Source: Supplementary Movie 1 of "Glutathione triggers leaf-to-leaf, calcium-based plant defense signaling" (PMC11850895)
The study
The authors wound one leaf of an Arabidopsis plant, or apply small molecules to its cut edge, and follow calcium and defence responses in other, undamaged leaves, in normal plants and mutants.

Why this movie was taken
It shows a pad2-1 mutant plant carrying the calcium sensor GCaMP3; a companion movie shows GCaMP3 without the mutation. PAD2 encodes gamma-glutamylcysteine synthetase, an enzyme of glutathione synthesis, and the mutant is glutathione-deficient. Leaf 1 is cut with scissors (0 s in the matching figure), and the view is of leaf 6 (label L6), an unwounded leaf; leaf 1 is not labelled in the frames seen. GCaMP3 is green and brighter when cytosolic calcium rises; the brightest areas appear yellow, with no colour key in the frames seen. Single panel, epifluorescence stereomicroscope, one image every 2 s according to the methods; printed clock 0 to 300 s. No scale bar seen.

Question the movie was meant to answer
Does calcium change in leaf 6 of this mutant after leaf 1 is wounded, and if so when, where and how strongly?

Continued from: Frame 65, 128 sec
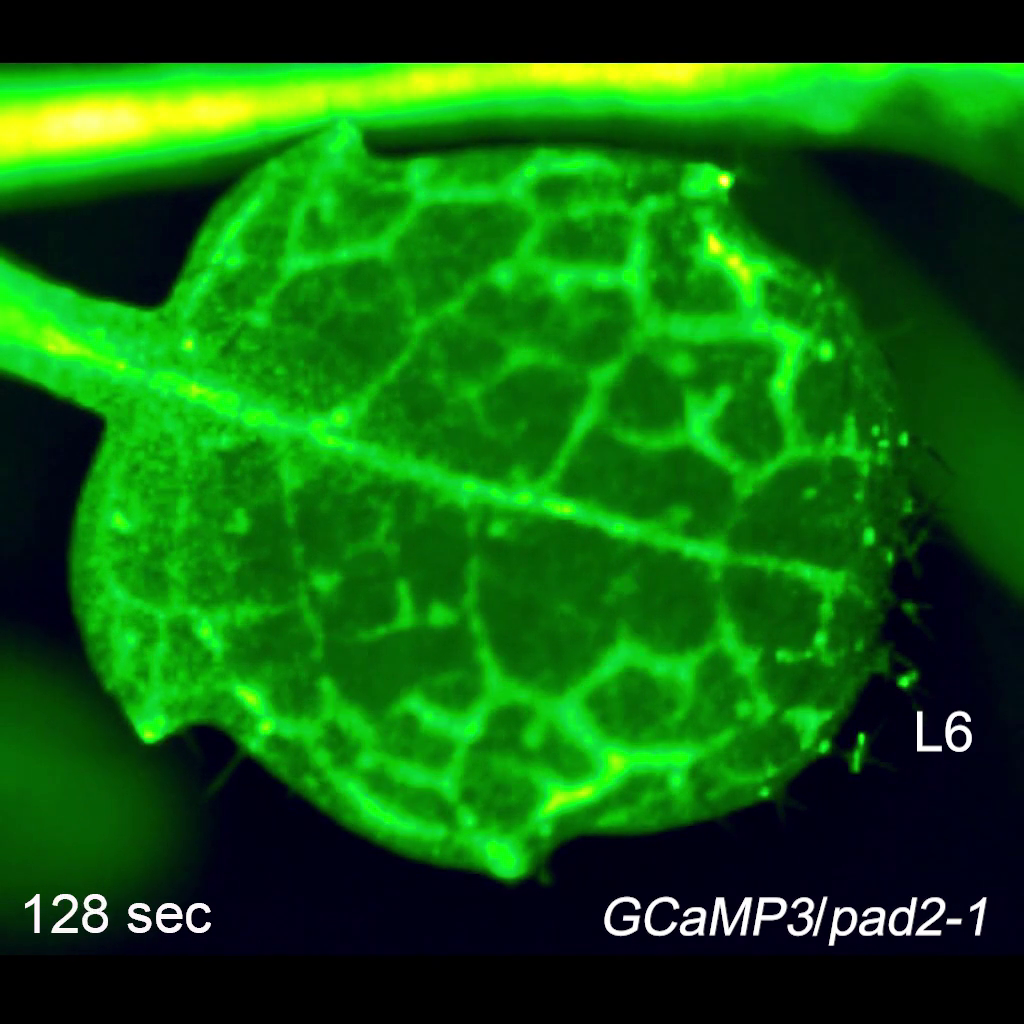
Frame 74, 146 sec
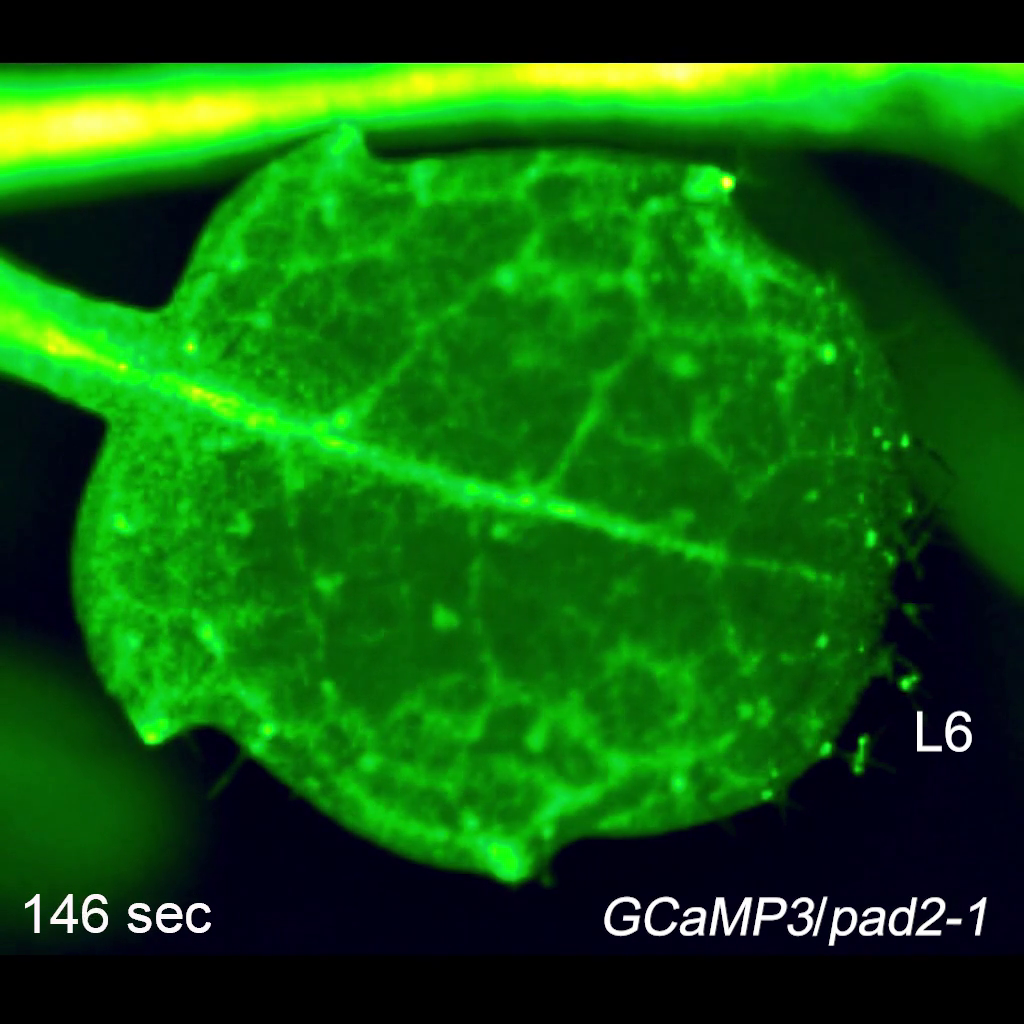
Calcium is now being cleared from the outer vein loops of leaf 6, which were still high at 128 s, so the pad2-1 minor-vein response is transient. GCaMP3 falls steadily in the distal and marginal loops, and by 144–146 s most are faint, broken traces. Near the tip, where veins lit up at about 108–118 s, the rise and most of the fall fit within roughly 30–40 s. Photobleaching or focus drift is unlikely, because the petiole strand and proximal midrib grow brighter over the same seconds.

The main strand thus departs from the rule that recovery follows activation order: it fired first yet is still rising near the petiole, while its late-firing distal end fades. Continued elicitor or electrical input from the petiole could sustain it, as could slower clearance or asynchronous firing in its many cells. Tissue around some marginal veins looks slightly mottled, perhaps from weak spread into adjoining cells, but no clear mesophyll wave follows.

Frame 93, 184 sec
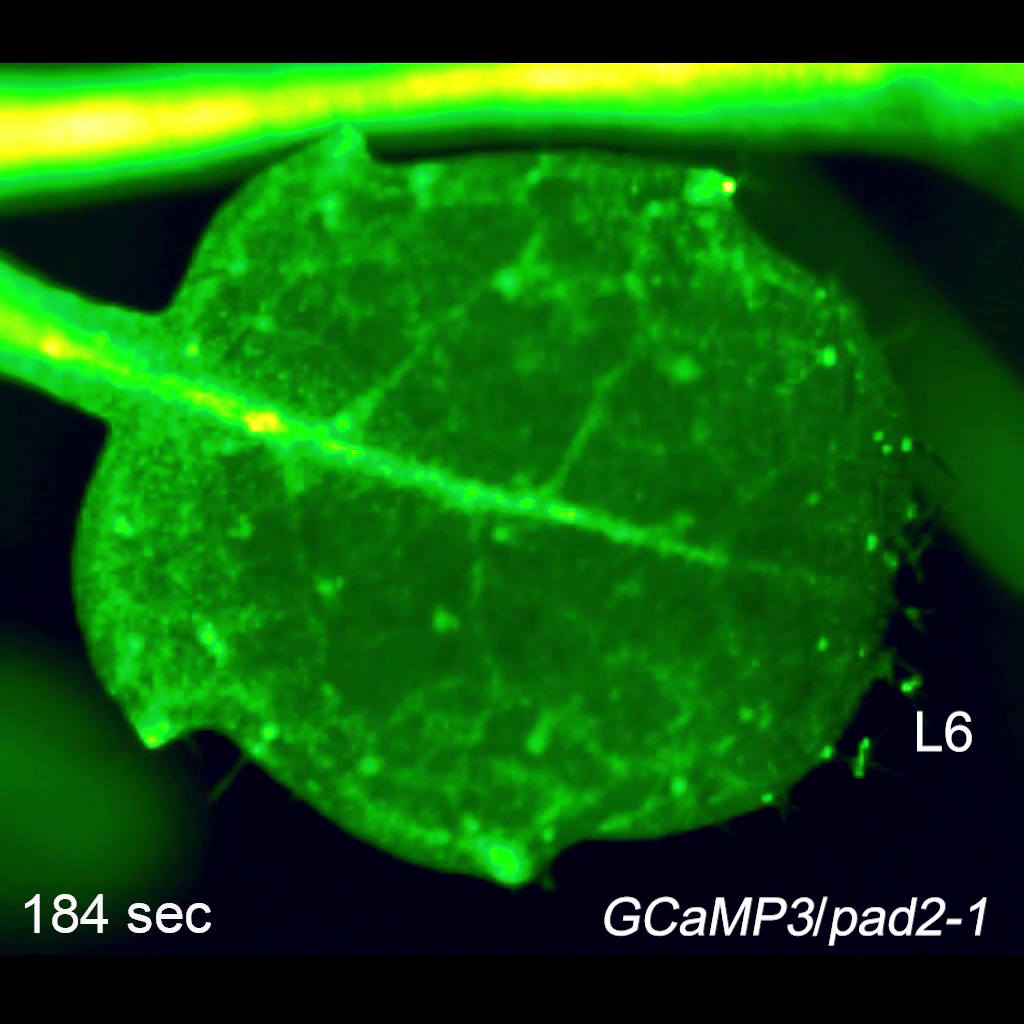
Leaf 6's minor veins continue to recover, while a small part of the proximal midrib becomes newly active. GCaMP3 falls most clearly in the marginal loops up to about 160 s, then more slowly, leaving faint, broken traces by 184 s. That slowing fits pumps and exchangers removing less calcium as cells near rest. The mottled tissue beside the marginal veins also dims without advancing into the areoles, so any spread beyond the vasculature stays weak. Wild-type leaves from the same study do the reverse at this stage: after their veins dim, calcium advances from the veins into the mesophyll.

Near the first side veins, a short stretch of midrib brightens from about 152 to 172 s and stays high to 184 s, while bright stretches closer to the petiole partly fade. Cells in the main strand are therefore not all just clearing calcium slowly: some rise late, supporting asynchronous firing or continuing input. Repeat firing or late recruitment of a few cells is possible, but individual cells are not resolved. In pad2-1, the wound signal thus leaves a prolonged response in the main strand. That persistence is not itself abnormal, since the main vein also stays high in wild type; what is missing here is the spread from it.

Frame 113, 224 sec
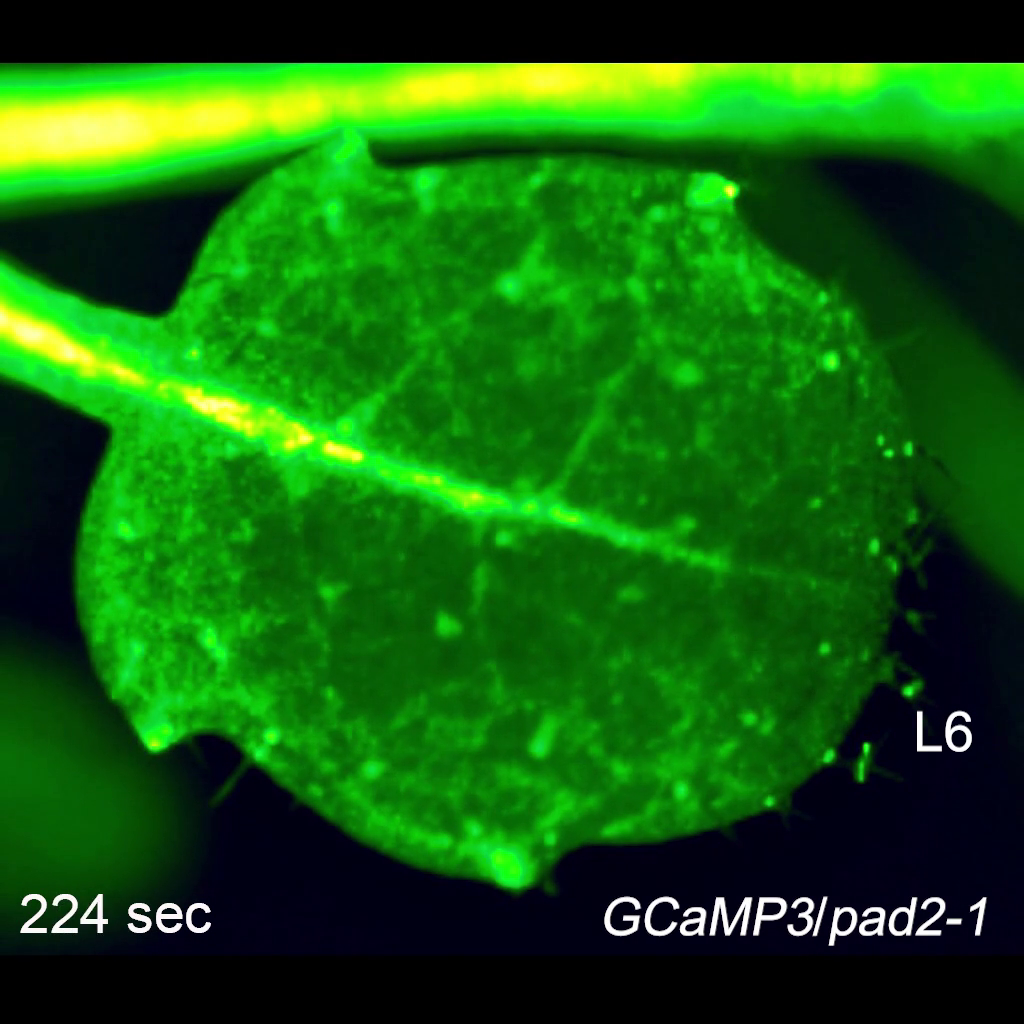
The main strand of leaf 6 is going through a renewed, stronger calcium rise, while the minor veins stay low. GCaMP3 climbs again in the petiole strand from about 190 s. The active midrib patch before the first side veins lengthens, mainly back toward the petiole. Beyond that junction a separate short stretch brightens by 198 s and strengthens to 218 s, and patches farther along the midrib follow by 224 s. The late rise at 184 s was therefore the start of a broader reactivation, not just a few cells.

The patches grow in place and join imperfectly, unlike a single front, so cells along the strand probably fire at different times under continuing elicitor or electrical input. Late recruitment of another vascular cell type, or repeat firing after recovery, would also fit. The whole view, foci and empty background included, brightens slightly at 192–200 s, but the strand gains far more and keeps climbing after that step, so its rise is real. This input no longer triggers the loops, perhaps because it is too weak or their cells are refractory. Glutathione shortage thus does not prevent prolonged main-vein signalling.

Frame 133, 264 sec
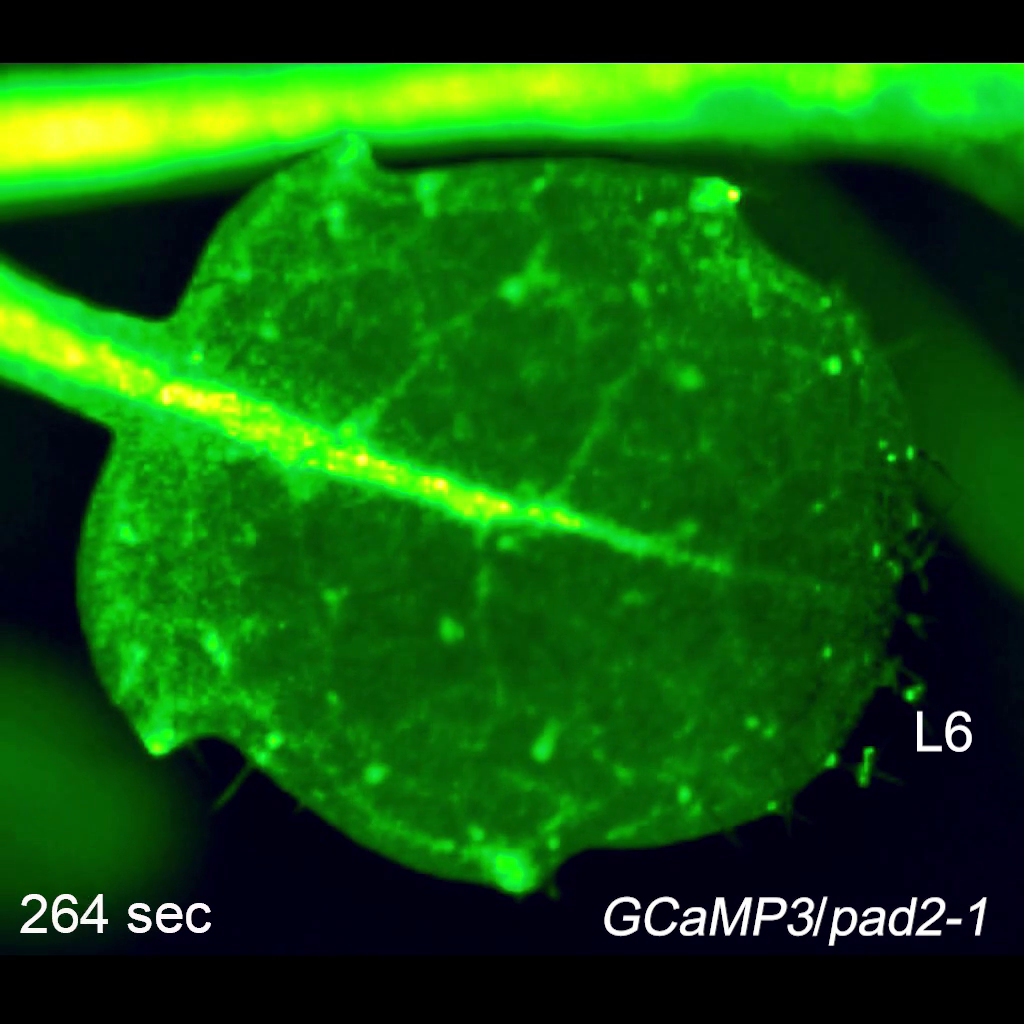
The calcium rise in leaf 6's main strand is now widening sideways more than moving toward the tip, which suggests that cells flanking the vascular core are being recruited late. At 224 s GCaMP3 was highest in a narrow core with a few intense stretches. From about 238 s the core before the first side vein stops brightening while the tissue beside it gains on it, and by 250–264 s the proximal midrib and petiole strand form a broader, grainy band, roughly a third wider in the basal stretch than at 224 s. Scattered light from the core is an unlikely main cause, because the core no longer brightens as the flanks gain.

The flanking cells may be vascular parenchyma, bundle sheath or midrib cortex, receiving an elicitor leaking from the conduits or a signal through plasmodesmata. The separate midrib patches also largely join, but the rise tapers beyond the second side-vein junction.

The rest of the blade looks darker from about 248 s, but it drops in near-synchronous steps across veins, areoles and trichome foci together, with the background flickering too. This is mainly a change in image brightness or focus, and says little about calcium clearance. No minor-vein or areole rise accompanies the widening, so this late pad2-1 response stays largely confined to the main strand.

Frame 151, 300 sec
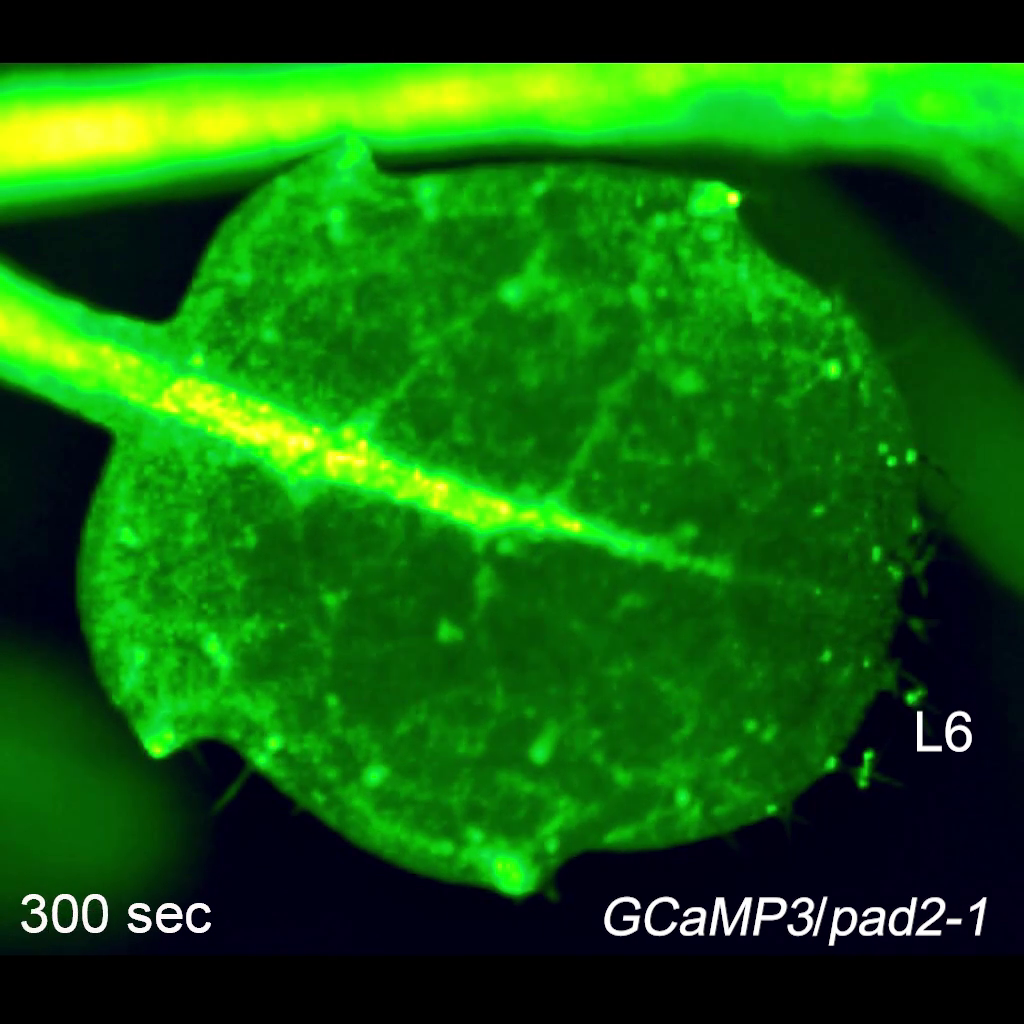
Leaf 6's main strand is still rising and widening at 300 s, and one small outer region joins it weakly. GCaMP3 keeps climbing in the flanks of the proximal midrib, so the band of responding cells is now clearly broader than at 264 s.

The whole blade, foci included, brightens almost together between about 264 and 270 s, which returns it to near its 240 s level and is better read as a change in image brightness or focus than as calcium. After that step, the blade around one distal tooth and along the margin beyond it goes on rising by roughly 10–15% until about 294 s, in mottled patches, while areoles beside the midrib stay flat. A local calcium rise is likely there, but it is faint. The opposite margin does not rise above its earlier level, so it gives no evidence of a general second response.

The tooth patches grow in place over tens of seconds, unlike the fast vein sweep at 90–120 s. Cells beside the minor veins, perhaps bundle sheath or mesophyll, may be responding to elicitor delivered in xylem toward the hydathode, though renewed firing of the veins themselves is possible.

At 300 s low glutathione has thus permitted a fast vascular response and a prolonged main-vein one, but not the filling of the areoles that covers most of the blade by this time in two wild-type leaves from the same study. The comparison points to a weakened response; one pad2-1 leaf cannot show how consistent that is.

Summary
In wild-type Arabidopsis, a wound sends electrical and chemical signals through the vasculature, and GLR3 channels help turn them into calcium rises in distant leaves. In this glutathione-deficient pad2-1 plant, leaf 6 stayed near rest until about 60 s. Cutting leaf 1 probably disturbed the view at 28–34 s, but the resting pattern was intact by 34 s. GCaMP3 then rose in the petiole strand and midrib base by 68 s and along most of the midrib by 74 s. From about 90 to 120 s, calcium rose rapidly and outward through side veins, loops and apical branches, while the areoles stayed near baseline. Inner veins recovered from about 108 s and most outer loops by 146 s, presumably as pumps and exchangers cleared calcium. The main strand did not recover: its petiole and basal part rose again from about 114 s, partly faded in places, rose more strongly from about 190 s, and widened into flanking tissue from about 238 s. A faint local rise appeared near one distal tooth after about 270 s. At 300 s the main strand was still high.

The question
Yes: calcium changes in leaf 6, but weakly. It enters through the petiole at 60–68 s, about 30–40 s after the probable cut (60–68 s if the cut was at clock 0). It fills most of the vein network by 108–120 s, recovers in minor veins by 146–184 s, and persists in the midrib to 300 s. Frames 034, 108, 184 and 300 show this. In two companion recordings of wounded GCaMP3 plants without the mutation, the midrib responds after a similar delay (about 30–45 s), and the veins start to fire about 45 s after the cut against nearly 60 s here. The larger difference is in strength and spread. At the peak, mean blade brightness is about 1.4 times rest in pad2-1 and nearly 3 times in each wild-type leaf; about 28% of the blade exceeds 1.5 times its resting brightness, against 74–83%. By 300 s the wild-type areoles have filled so that 90% of the blade is above that level, against 8% here. Glutathione shortage thus appears to weaken the vein response and to block its spread into mesophyll, more than to prevent arrival. The displays are not calibrated and only one pad2-1 plant is seen, so the size of the effect and the small delay need replicates.

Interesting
First, the minor veins fire once and recover, while the main strand rises repeatedly. Their cells may be refractory, or the later input too weak. In wild type the later phase instead invades the areoles from the veins. The difference is clear, the cause uncertain: the mutant may supply too little elicitor, as glutathione fed into the xylem can itself depolarise a distant leaf (PMC10828190), or its cells may respond less. Adding glutathione to the cut edge of a pad2-1 leaf, with surface-potential recording, would test this.

Second, the late midrib rise broadens into a grainy band, clearest at 300 s. Cells flanking the vascular core may be recruited by leaking elicitor or through plasmodesmata. I am fairly confident of the widening, not of the cell types. Confocal imaging with GCaMP restricted to phloem, xylem-contact or bundle-sheath cells would identify them; blocking plasmodesmata would test the route.

Third, some vein segments brightened before their links, and a faint late patch grew near a distal tooth. Both suggest local triggering, perhaps by xylem-delivered elicitor reaching a hydathode. Other work finds that vascular calcium waves travel like a bulk-flow tracer (PMC9586480), which fits delivery in the xylem. Confidence is moderate for the first pattern and low for the second, which is only about 10–15% and follows a general change in image brightness. Tracking a xylem dye alongside calcium, and repeating in glr3.3 and glr3.6 mutants, would test this.

